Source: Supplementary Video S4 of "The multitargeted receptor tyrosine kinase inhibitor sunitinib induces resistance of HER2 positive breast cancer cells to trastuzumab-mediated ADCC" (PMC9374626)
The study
The authors co-culture HER2-positive human breast cancer cells with natural killer (NK) cells and the anti-HER2 antibody trastuzumab, a setting for antibody-dependent cell-mediated cytotoxicity (ADCC), and test how clinically used drugs act on it.

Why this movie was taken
To follow the co-culture live with the kinase inhibitor sunitinib present. JIMT-1 target cells were loaded with calcein-AM (green, a live-cell stain), pretreated with sunitinib for 30 min, then given unstained CD16.176V.NK-92 cells, two per target cell, and 10 µg/ml trastuzumab; final sunitinib 10 µM. Single panel: green calcein over a grey image that also shows unstained cells. 10x objective, one image every 10 min for 3 h. No clock or scale bar is visible in the frames supplied.

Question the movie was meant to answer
What happens to the calcein-stained target cells, and how do the unstained NK cells behave around them, over 3 h with sunitinib present?

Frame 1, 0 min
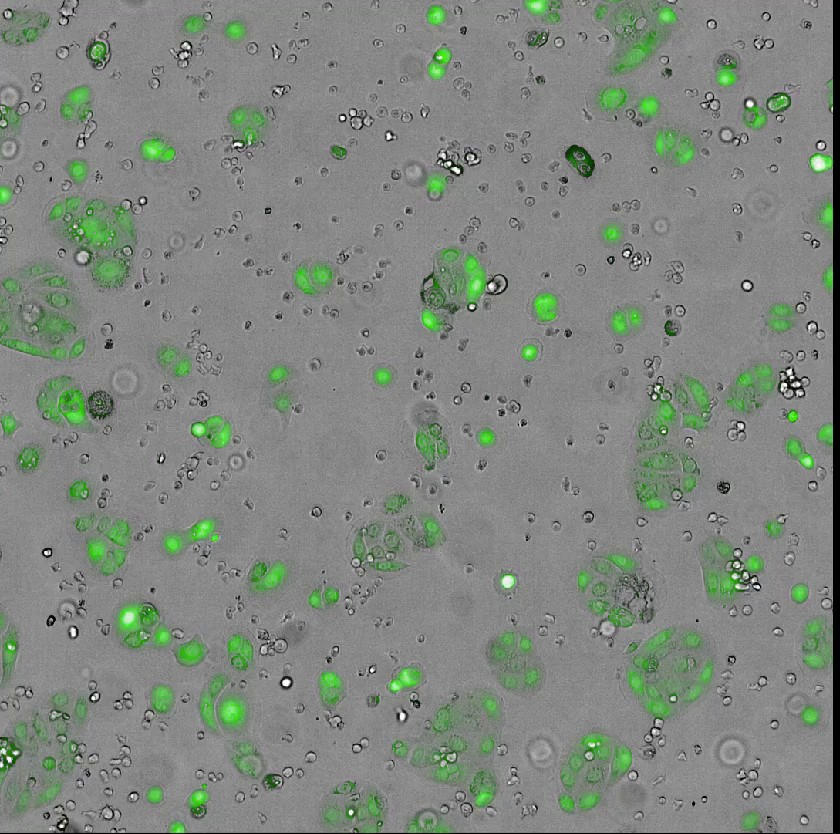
The system is an antibody-guided killing assay. JIMT-1 breast cancer cells display HER2, trastuzumab binds it, and the antibody's Fc end can engage CD16 (the high-affinity 176V form) on NK-92 cells. In normal ADCC, CD16 signals through tyrosine kinases. The NK cell tightens its contact into a synapse and releases perforin and granzymes, which damage and kill the target. JIMT-1 esterases convert calcein-AM into a fluorescent dye that intact membranes retain, so abrupt dye loss would report lysis, whereas slow dimming could be leakage or bleaching. Dye retention alone does not prove health: in the drug-free companion movie, targets touched by NK cells contract and bleb while still bright, so shape matters as much as signal. Sunitinib, a multi-kinase inhibitor that could affect either partner, itself fluoresces green and collects in lysosomes (PMC4359223), so punctate signal need not be calcein.

At the start, most targets appear viable: calcein fills spread cells in cohesive epithelial islands and brighter, rounder single cells or pairs, whose greater thickness probably explains much of their brightness. A few dark, granular or shrunken cells may be damaged or simply poorly loaded. The small, unstained NK cells are mostly dispersed between islands, with some in clumps, as NK-92 cells often grow, and others touching targets. Widespread NK gathering around targets is not evident, and a still frame cannot distinguish chance contact from a synapse.

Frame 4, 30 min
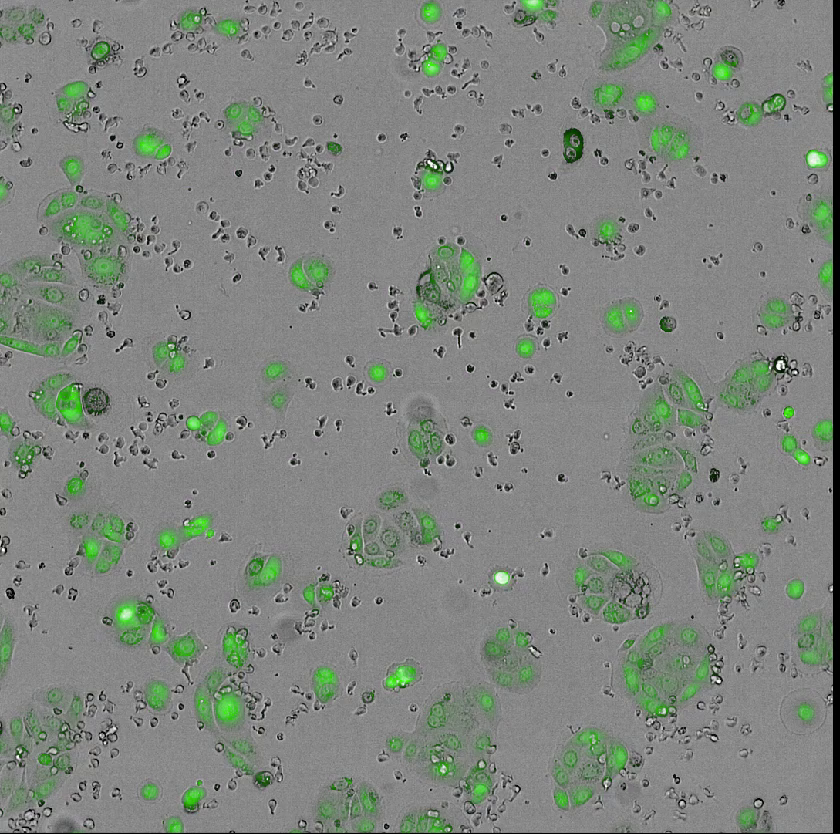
The NK-92 cells move from settling to searching, and some now reach their targets. The floating, out-of-focus cells seen at the start are gone by 10 min, probably sunk to the dish floor. Many NK cells then become angular or tailed, the polarised shape of crawling lymphocytes, and they change position between images. Some of the early sharpening is focus, but the tails and rearrangements persist. At this stage, 10 µM sunitinib has therefore not abolished NK motility.

NK cells increasingly border the islands, and small groups touch single targets: one rounded cell gains a cluster along one side by 20 min and keeps it at 30 min. Trastuzumab–CD16 binding could stabilise such contacts, but adhesion receptors or chance collision could too.

Contact has not yet become widespread killing. Nearly all targets, including that cell, retain calcein and their outlines, so their membranes remain largely intact. This could reflect blocked CD16 signalling or simply the time needed to form synapses and deliver granules.

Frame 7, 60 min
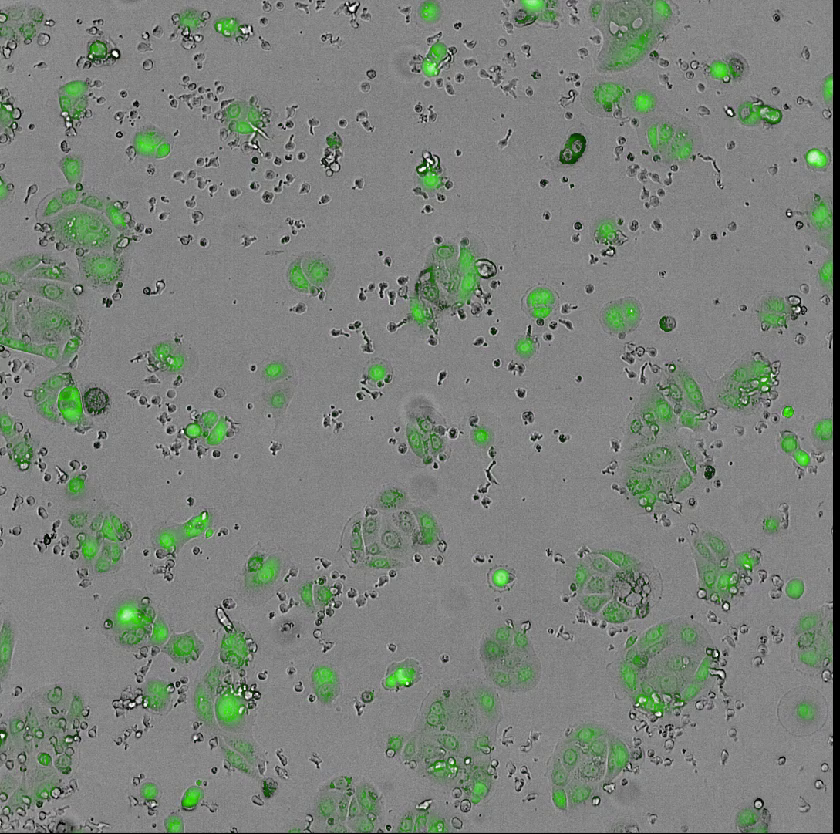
The NK-92 cells are finding and staying with targets, but contact is still not leading to visible killing. They gather in small groups along island edges and around single JIMT-1 cells. One large rounded target gains a cap of NK cells by 40 min that is still there at 60 min, and some now seem to sit on top of it. Other NK cells stay elongated or tailed, so motility persists under sunitinib.

These targets keep their calcein and, as importantly, their shape, including the cell that has carried an NK cluster since about 20 min. In the drug-free companion movie, targets touched by NK cells are already rounding, brightening and blebbing between 30 and 60 min, so NK-92 cells can work on this timescale. Killing times still vary widely: antibody-coated B-cell targets took from 12 min to almost 3 h with primary NK cells (PMC8008054). The lag fits a block after adhesion, perhaps in the kinase signalling that links CD16 to granule release, but hardier targets or loose, non-synaptic contact would look the same. Several targets remain nearly untouched, so encounter is also uneven.

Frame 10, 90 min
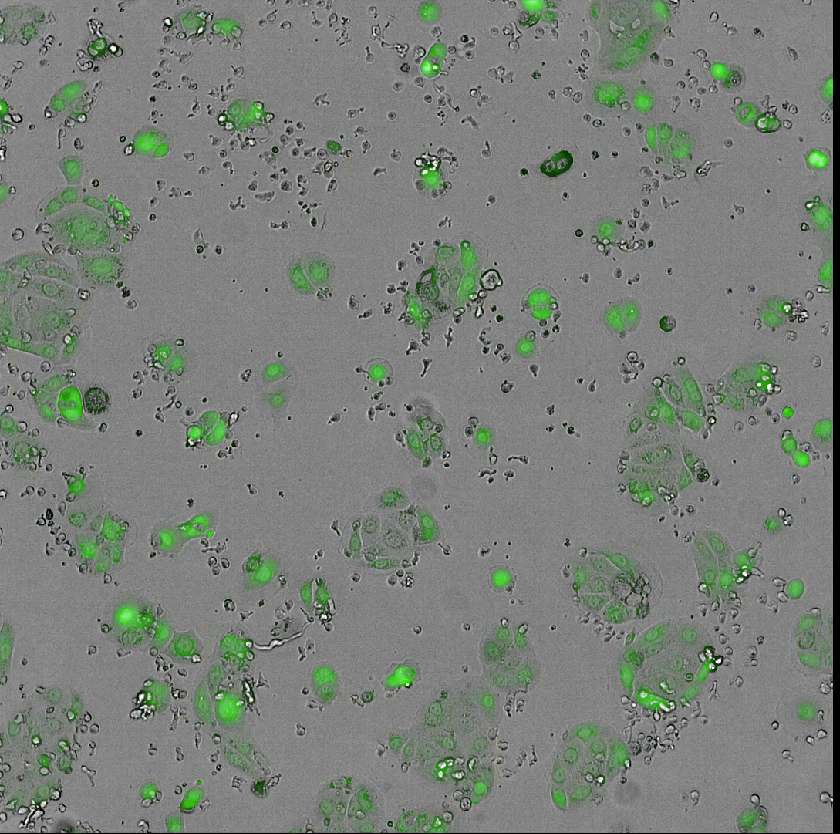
The contacts prove partly reversible: NK-92 cells attach to JIMT-1 targets, and some leave again without visibly killing them. One rounded target bordered by several NK cells at 60 min has fewer by 90 min, though two or three stay on its margin, and it keeps its calcein and spread edge. A small, already shrunken target also loses most of its attached group, while another rounded target keeps its NK cap throughout and stays labelled. NK cells still change shape and position, so motility persists at 90 min.

One contact looks more consequential. At the edge of a large island, JIMT-1 cells crowded by NK cells draw together and brighten between 60 and 90 min. Refraction by overlying NK cells adds to the brightness, but contraction around retained dye is how targets die in the drug-free companion movie, so early injury here is plausible.

Most contacts do not progress this far. Sunitinib may leave adhesion and crawling working while weakening CD16 signalling to granule release, but slow or sublethal hits would look similar.

One very bright, rounded target fades gradually through this interval with only a single NK-sized cell at its edge. Lone targets elsewhere fade too, so bleaching or slow leakage is likelier than lysis, and modest dimming should not be counted as killing.

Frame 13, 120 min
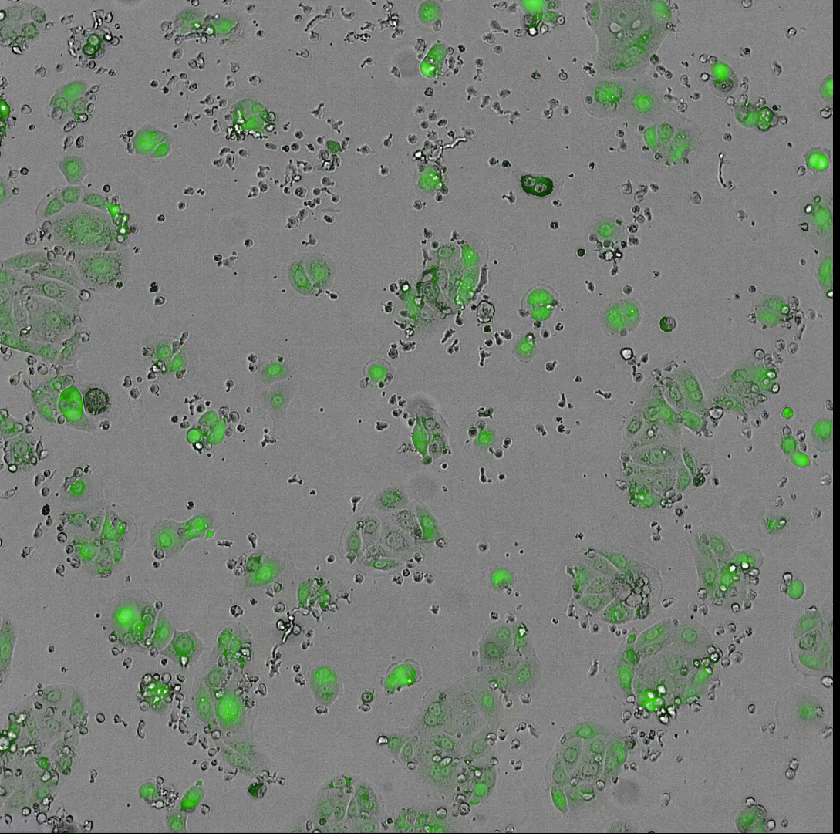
NK-92 cells keep exchanging partners without broad killing: between 90 and 120 min nearly all JIMT-1 islands and single targets keep their calcein and spread shape. A clump capping one rounded target loosens into a string of NK cells leading away from it, and the target, though more angular, remains labelled. Another small target becomes ringed by a fuller NK rosette. Its signal turns patchy under the overlying cells, which may refract it, so injury there is possible but unproven.

A few targets do change shape abruptly. The crowded edge of the large island condenses into a compact, brighter body ringed by NK cells. In a small island, one spread cell pulls in and brightens between 110 and 120 min, with only one or two NK cells near it. Contraction with dye retained resembles target death in the drug-free companion movie, but drug stress or simple retraction would look similar.

Recruitment and release run side by side while injury stays rare, so the shortfall still looks downstream of contact. Blocked CD16 signalling or granule release remains a plausible guess. NK-92 cells also cling to one another, so clumping alone does not indicate a synapse.

A dark, dimly labelled cell with no NK cluster shifts steadily by most of its own length and probably crawls.

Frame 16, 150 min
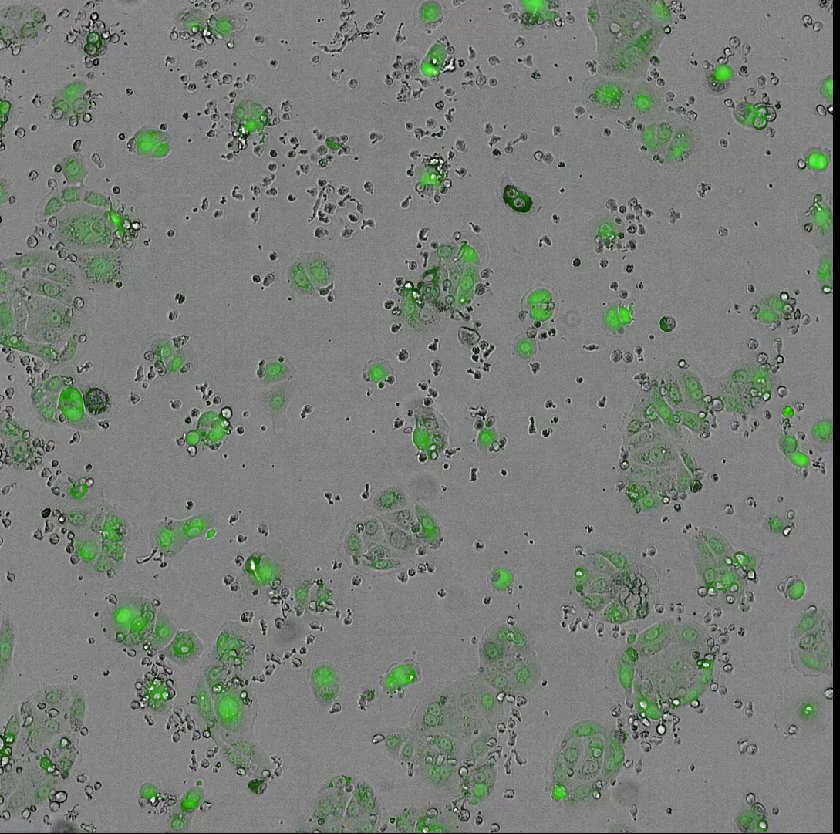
NK-92 cells keep gathering on JIMT-1 targets without killing most of them. The string of NK cells beside one target draws back into a compact cap on it by 150 min. Another target gains a fresh clump. Both remain labelled, as does the rosetted target suspected of injury, making its complete permeabilisation unlikely. Elsewhere a branching NK chain breaks up, so these assemblies probably partly reflect NK-to-NK adhesion.

The clearer change is in some targets. A spread pair draws in and brightens abruptly between 120 and 130 min, and one partner then puts out bleb-like protrusions. An elongated cell at an island edge collapses into a bright, knobbly ball between 140 and 150 min. A dim lone cell appears to shrink beneath a single NK cell that has climbed onto it. All keep calcein, so greater thickness probably explains the brightening.

Sudden contraction with blebbing suggests apoptosis more than simple loss of adhesion, and targets die with this shape in the drug-free companion movie. Yet the pair carries only one NK-sized cell, fixed at its junction since about 60 min, and the island-edge cell has none visibly attached. A brief or earlier NK hit and sunitinib toxicity are both possible, so these are probable injuries whose cause the movie does not show.

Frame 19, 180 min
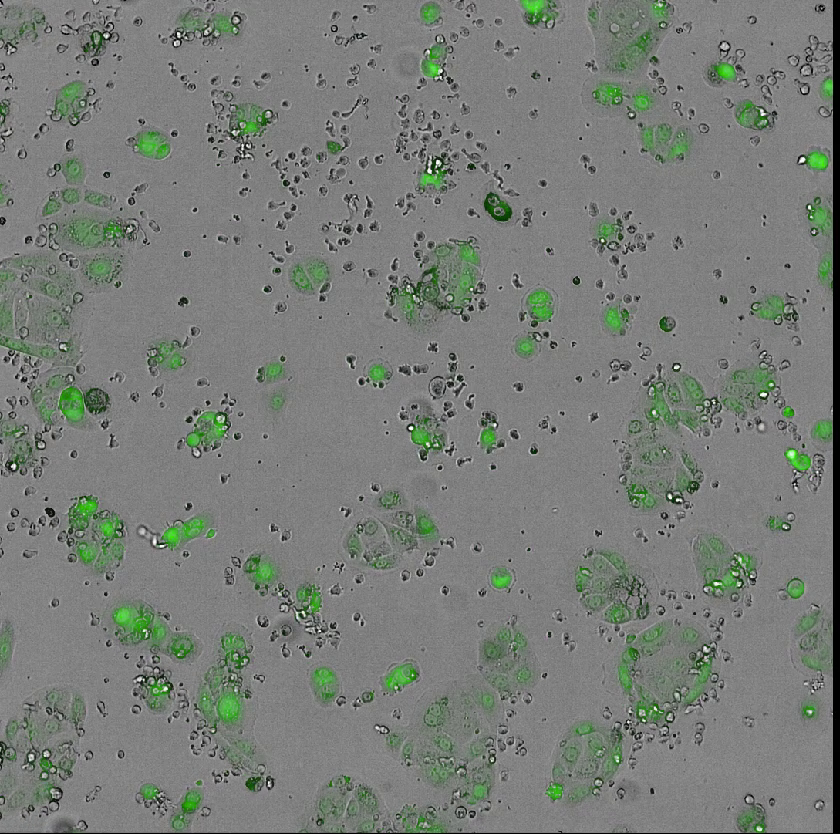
At three hours most JIMT-1 targets and NK-92 cells still coexist, but injury is becoming more frequent. NK cells crawl, attach and leave, and one rounded target retains its NK cap throughout, still labelled. Another loses most of its clump as NK cells accumulate nearby.

One death looks nearly complete. In the pair that had contracted and blebbed, one partner shrinks by 170 min to a dark, granular remnant with little dye, while its neighbour stays labelled. The compact, NK-ringed body at the large island's edge fades, which could be partial leakage.

New contractions also appear. A pair rounds up at 160 min with an NK cell touching it. In a left-hand island, a cell under NK cells draws in and brightens over 160–170 min. In the final image three more targets, each touched by NK cells, suddenly condense and brighten with ragged or blebbed edges: a single cell now against that island, one end of an elongated pair, and one of two adjacent cells. With no later image, their fate is unknown.

Some killing therefore probably breaks through. In the drug-free companion movie most islands are broken into bright, blebbed clumps by now, so slow NK-92 killing alone does not explain the contrast. Sunitinib may act between CD16 engagement and granule delivery, or make targets more resistant; the two movies cannot separate these.

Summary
In antibody-guided killing, trastuzumab links HER2 on JIMT-1 cells to CD16 on NK-92 cells; CD16 signalling then normally drives a synapse, granule release and target death. At 0 min, most targets hold calcein and NK cells lie dispersed. By 30 min, NK cells are polarised and moving, and by 60 min they border islands and cap single targets. From 60 to 180 min they attach, clump, rearrange and sometimes leave. Most targets, including several carrying NK clusters for an hour or more, keep calcein and their spread shape, although signal fades gradually across the field, probably by bleaching or leakage. A minority contract, brighten and bleb: an island edge crowded by NK cells from 60–130 min, scattered cells from 120 min, and three NK-touched targets in the last image. One partner of a contracted pair ends as a nearly dye-free remnant. Motility and adhesion therefore persist at 10 µM sunitinib, while killing is sparse and late rather than absent. Blocked CD16 signalling or granule release is one plausible explanation; weak non-synaptic contact or target resistance would look alike.

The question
Most calcein-loaded targets remain labelled and attached for 3 h, while NK cells crawl to them, form clusters and partly exchange partners (compare 0, 60 and 180 min). The companion file, listed as the drug-free co-culture, looks very different: targets round up and bleb from about 30 min, and most islands are broken into bright clumps by 180 min. Sudden local brightenings, a rough sign of contraction, are about ten times more frequent there. That supports the file assignment and a strong protective effect of sunitinib. It also shows that dying targets can stay bright, so calcein retention alone undercounts death. These are single, unmatched fields with different target density, and no sunitinib-only field is available, so neither the effect's size nor its side of action (NK cell or target) is settled. Sunitinib's own green fluorescence could also mask some calcein loss.

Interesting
First, NK recruitment is uneven: some single targets and island edges become ringed, while nearby labelled cells have few partners even at 150 min. I am fairly sure of the pattern. HER2 density, adhesion ligands or NK-to-NK clumping could explain it. Measuring HER2 per target, omitting trastuzumab or blocking CD16 would separate these.

Second, one spread pair contracts abruptly by 130 min; one partner blebs, then is a dark remnant by 170 min while the other stays labelled. A single NK-sized cell has sat at their junction since about 60 min. The death-like sequence is clear; its cause is not. An NK hit, drug toxicity or both are possible. Caspase and membrane-impermeant dyes, with sunitinib-only targets, would test this. The three late contractions beside NK cells raise the same question, and imaging beyond 3 h would show whether killing is delayed or blocked.

Third, a dark, weakly labelled cell travels about two and a half times its own length over 3 h without a lasting NK cluster. Its displacement is certain; active crawling is likely, because neighbours stay put. It may be a motile, poorly loaded tumour cell. Identity markers and tracking with and without sunitinib would help.

